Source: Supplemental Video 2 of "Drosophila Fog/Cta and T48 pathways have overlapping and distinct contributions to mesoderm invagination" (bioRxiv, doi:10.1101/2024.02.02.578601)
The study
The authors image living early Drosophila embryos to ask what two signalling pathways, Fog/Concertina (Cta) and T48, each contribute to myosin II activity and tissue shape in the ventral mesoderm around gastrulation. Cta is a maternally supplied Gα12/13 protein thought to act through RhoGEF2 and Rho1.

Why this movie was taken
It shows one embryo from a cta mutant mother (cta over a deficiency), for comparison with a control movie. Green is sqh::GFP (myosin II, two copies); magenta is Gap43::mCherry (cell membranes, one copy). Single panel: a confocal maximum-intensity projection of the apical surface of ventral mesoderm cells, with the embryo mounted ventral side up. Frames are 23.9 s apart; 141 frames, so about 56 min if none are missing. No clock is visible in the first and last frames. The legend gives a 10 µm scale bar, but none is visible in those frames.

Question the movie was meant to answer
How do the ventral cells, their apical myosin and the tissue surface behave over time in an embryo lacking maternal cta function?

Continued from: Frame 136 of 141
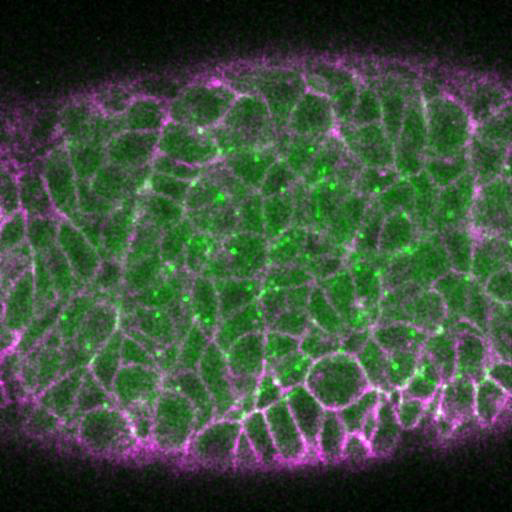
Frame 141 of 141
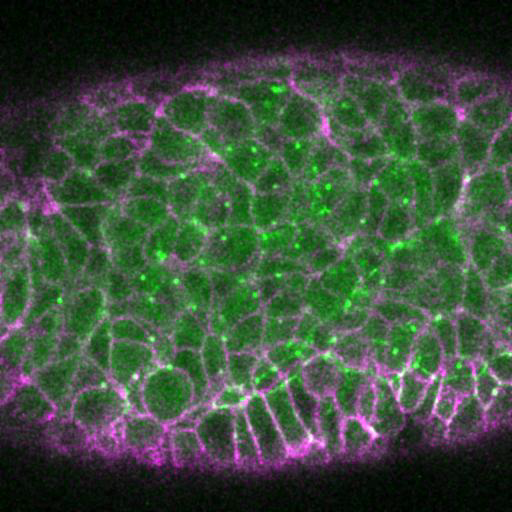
The last cells at the flank boundary are still dividing, and the movie ends with the mesoderm exposed. Over these two minutes the large round cell on the boundary row elongates, then splits within about a frame, with sqh::GFP brightest at both ends of the new interface, as expected of a closing cytokinetic furrow. It is the cell that stayed undivided in the last note, so its earlier thin line was not a completed furrow. One daughter lies toward the flank and the other toward the middle, and the myosin-bearing row now runs along the new border between them. A cell farther along rounds up, probably entering mitosis.

The tall flank cells, the paired rows and the narrow file between them persist, supporting a maintained mesectoderm–ectoderm boundary, though its fate is unmarked. Midbody-like dots remain among the small daughters.

The control closed its furrow roughly 9 minutes after its first myosin foci. This embryo, more than 40 minutes after its own, has none. Its residual Rho1 input, plausibly through T48, was enough for pulses, local creases and modest narrowing of the tissue, but not for folding. That contrast fits loss of Cta, although a second cta embryo folded partly, so the severity here is not the only outcome.

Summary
The future mesoderm folds when Rho1-activated myosin II constricts its apices and adherens junctions carry tension between them. This embryo lacked maternal Cta, leaving T48 and any other Rho1 inputs. For about 11 min the apices flattened into polygons and became unequal, while sqh::GFP stayed mostly diffuse. Clear apical myosin appeared by 13.5 min in scattered, mostly small cells and spread through a broad middle zone by 16 min, still pulsing out of step. Between 11 and 23 min both flanks moved inward and the field narrowed by about 20% across the short axis. Short myosin chains, membrane-rich knots and a seam formed off the midline, but no midline furrow followed. From 23 to 35 min the field instead lengthened by about 19% along the long axis, while knots loosened or re-formed, a transverse junctional cable came and went, and many cells rounded. From about 33 min, probable cytokinetic rings swept the exposed tissue, leaving small daughters and myosin dots. From about 45 min flank cells divided too. By 56 min the mesoderm was still outside, beside a narrow strip of cells held between two myosin rows.

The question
Without maternal Cta, ventral cells still assemble apical myosin, but unevenly and asynchronously (frames 35–51). Some apices constrict strongly while others stay broad, and myosin forms only short, interrupted chains. Their summed pull narrows the tissue modestly (28–59), then stalls. The surface creases locally off the midline (59–63), these creases prove unstable (63–88), and the exposed cells then divide (82–141). No midline furrow forms.

In the control, medial myosin fills nearly every ventral cell within about 3 min of the first foci, and the furrow closes after roughly 9 min. The missing features are therefore even activation and a continuous network, rather than myosin itself. In published work, Fog-pathway mutants constrict unevenly but often still invaginate, whereas loss of both T48 and Cta abolishes more [PMC7054018]. A second cta embryo here also folds partly, off to one side of the field, so this embryo is a severe case. The movie cannot show that T48 drives the residual activity, and a surface projection hides cell depth.

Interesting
1. Mesoderm probably divides while still outside (rings from frame 82; dots by 100). Division may proceed on a developmental clock without internalisation and end residual contractility. I am fairly confident of division, less of the causal link: myosin foci decline from about frame 60, before rings appear, though mitotic entry comes earlier than rings. Test: image histone and spindle markers, and delay mitosis with string (cdc25) loss or Tribbles overexpression.

2. The tissue stops narrowing just as it starts lengthening (frame 59), and a transverse myosin row assembles and breaks up during the extension (63–81). Germband extension outside may stretch the unfolded mesoderm and work against further constriction, or the contraction may simply have run out. Confidence is high for the switch, low for its cause. Test: block extension with pair-rule or Toll-receptor loss in cta embryos, and laser-cut the row to measure recoil.

3. Late in the movie, a file of small cells lies between two myosin rows, beside tall, narrow flank cells (130–141). The control builds a matching strip at its ventral midline, where divided mesectoderm forms cables against ectoderm [PMC12951602]. The mesectoderm boundary may thus form on schedule without invagination. The rows are clear; the fate identity is probable but unmarked. Test: live Snail and single-minded reporters, with local myosin inhibition.

